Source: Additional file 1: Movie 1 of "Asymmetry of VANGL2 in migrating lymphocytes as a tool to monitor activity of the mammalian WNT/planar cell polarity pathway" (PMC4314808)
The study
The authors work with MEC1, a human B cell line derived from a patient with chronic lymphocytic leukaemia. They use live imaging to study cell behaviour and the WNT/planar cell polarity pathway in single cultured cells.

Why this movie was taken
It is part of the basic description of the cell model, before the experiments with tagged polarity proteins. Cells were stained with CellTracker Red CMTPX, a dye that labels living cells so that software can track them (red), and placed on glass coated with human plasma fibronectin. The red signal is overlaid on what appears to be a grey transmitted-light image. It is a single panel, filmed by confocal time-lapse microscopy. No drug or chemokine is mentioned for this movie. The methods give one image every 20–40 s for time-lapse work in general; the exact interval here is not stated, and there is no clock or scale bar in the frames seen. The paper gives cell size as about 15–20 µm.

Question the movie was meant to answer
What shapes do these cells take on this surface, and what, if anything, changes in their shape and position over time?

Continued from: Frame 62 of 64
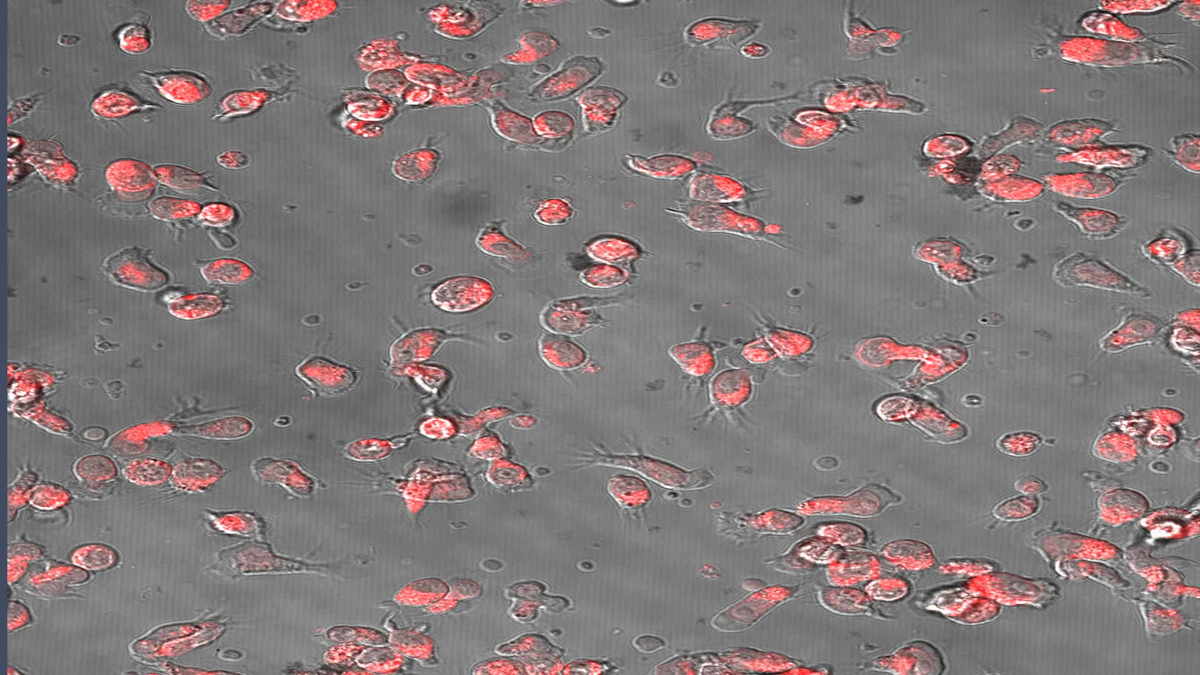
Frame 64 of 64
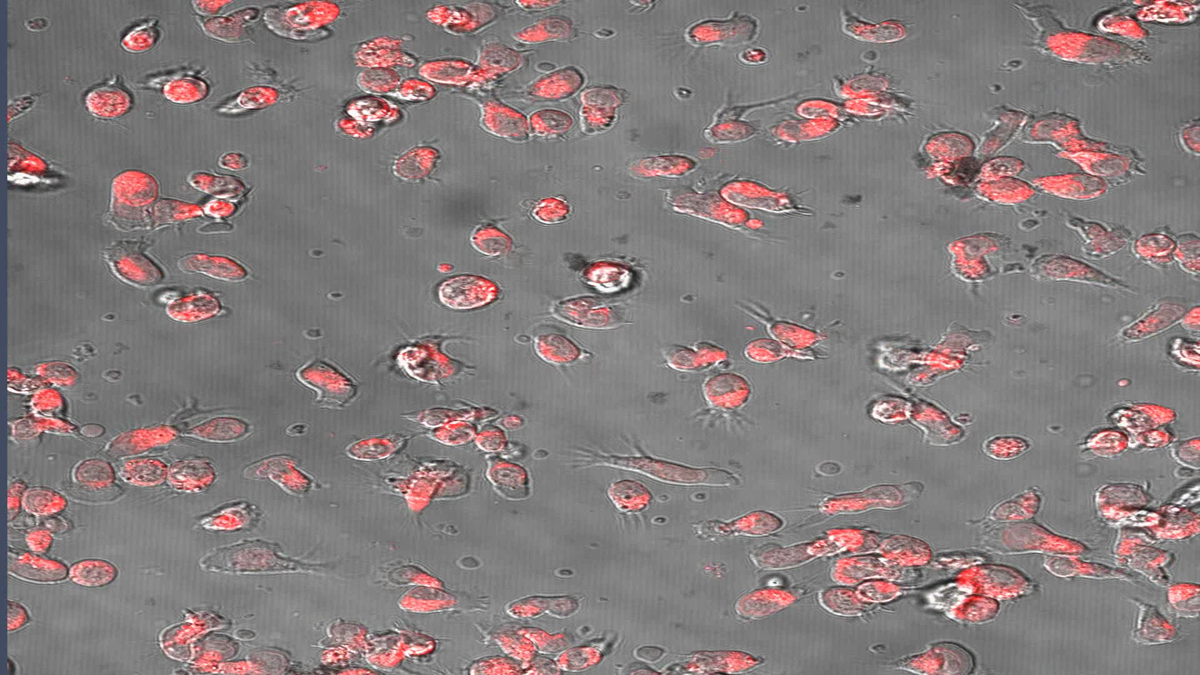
MEC1 cells end the movie still sorting protrusions by whether they hold. At the right, the rounded lobe noted last time stays in place for one frame, then turns bright-edged and loses its CellTracker signal. It has probably lifted from the fibronectin and out of the confocal plane, so it was not a secure front; its neighbour instead builds a dim, fringed front. Below, a small cell's knob fills with dye and merges into a wedge with little net travel, as if contents were squeezed forward. The cell beneath it creeps forward about a quarter of a body length, dim end leading.

The long-haired cell near the centre stretches and narrows as its front moves on but its hairs hold. Left of it, two cells joined by a thin bridge separate: one gathers into a raised, bright-rimmed mass with its neighbour, while the other loses its halo among the cells below.

Round, spread and elongated forms still coexist without a strong shared direction, so for many cells they appear to be interchangeable states.

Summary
MEC1 cells grip fibronectin, probably through β1 integrins, and crawl when actin extends one side while myosin II contracts and releases the other; none of these molecules is labelled here. Frame 1 already mixes round, pear-shaped and elongated fringed cells. By frame 5 some crawl individually in different directions past fixed debris, often dim end first with a CellTracker-rich rear. Round cells break symmetry by frames 8–15, and frames 18–25 add veil-like fronts, redirected lobes and abrupt rounding. From frames 29–45, motility runs in bouts: some cells advance about a body length while others polarise and stall. Rears often stay anchored in frames 49–58, so new fronts stretch, bend or retract. Contacts form and break throughout. At frame 64 round, spread and elongated cells still coexist. Such unprompted polarity fits other work: unstimulated MEC-1 cells also polarise and migrate under agarose [PMC9763939], and 10–38% of primary CLL cells polarise spontaneously in culture [PMC7010256]. The interval is not stated; if the general 20–40 s setting applies, the movie spans roughly 21–42 min.

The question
The movie answers clearly in qualitative terms. MEC1 cells take round, oval, wedge, pear, two-lobed and elongated tailed shapes, with hair fringes, veils or knobs (frames 1, 18, 35, 49, 64). Single cells switch among these: rounding to polarised (8, 41, 45), polarised to round (25, 29, 49) and axis reversal or turning (22, 25, 38). Many also change position individually (5, 12, 22, 38), while others change shape with little travel (41, 58), and a few stay near one place throughout. Automatic tracks, which favour isolated and slower cells, give a median displacement of about 0.4 body lengths over ten frames; about one in six such segments exceeds a body length and about a third cover less than 0.3. Elongated cells travel only somewhat farther than round ones (rank correlation 0.15 over five frames), and the shared direction is weak (mean resultant 0.13 of 1). Speed in real units remains unknown because interval and scale are missing, and the movie cannot show which molecules drive the changes.

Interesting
1. Hair-bearing ends often hold while the body stretches away (frames 41–64), so rear release may limit travel more than front formation. Moderately sure. It fits MEC-1 cells becoming elongated and adherent when ROCK is inhibited [PMC9763939] and T cells keeping attached, stretched rears when calpain is blocked [PMC2994845]. Image a membrane marker with paxillin or β1 integrin, vary fibronectin density, and inhibit myosin II, calpain or α4β1.

2. The dim, probably nuclear, end commonly leads and CellTracker-rich cytoplasm trails (5, 12, 38, 45), but exceptions occur (32, 35, 41). In migrating T cells the microtubule-organising centre lies behind the nucleus [PMC2808253], and MEC-1 cells gather endocytic vesicles in the uropod [PMC9763939], so a cytoplasm-rich rear is plausible. Nuclear position may accompany polarity without fixing direction. The pattern is fairly secure; nuclear identity is less so, and flattening also dims the dye. Add a DNA dye, microtubule-organising-centre and uropod markers, then correlate their order with displacement.

3. Cells gather around one dark body toward the upper right, which stays nearly in place. Dye-filled area within about 1.6 body lengths of it rises from 31% in frame 1 to 50% around frames 34–37, then falls back to about 24–32% by frames 58–64 as members leave, so the gathering is transient. A dying cell or debris might retain or attract them, but chance collision plus adhesion is plausible. Low confidence. Compare arrival and dwell times with random sites, and seed inert beads or apoptotic cells.

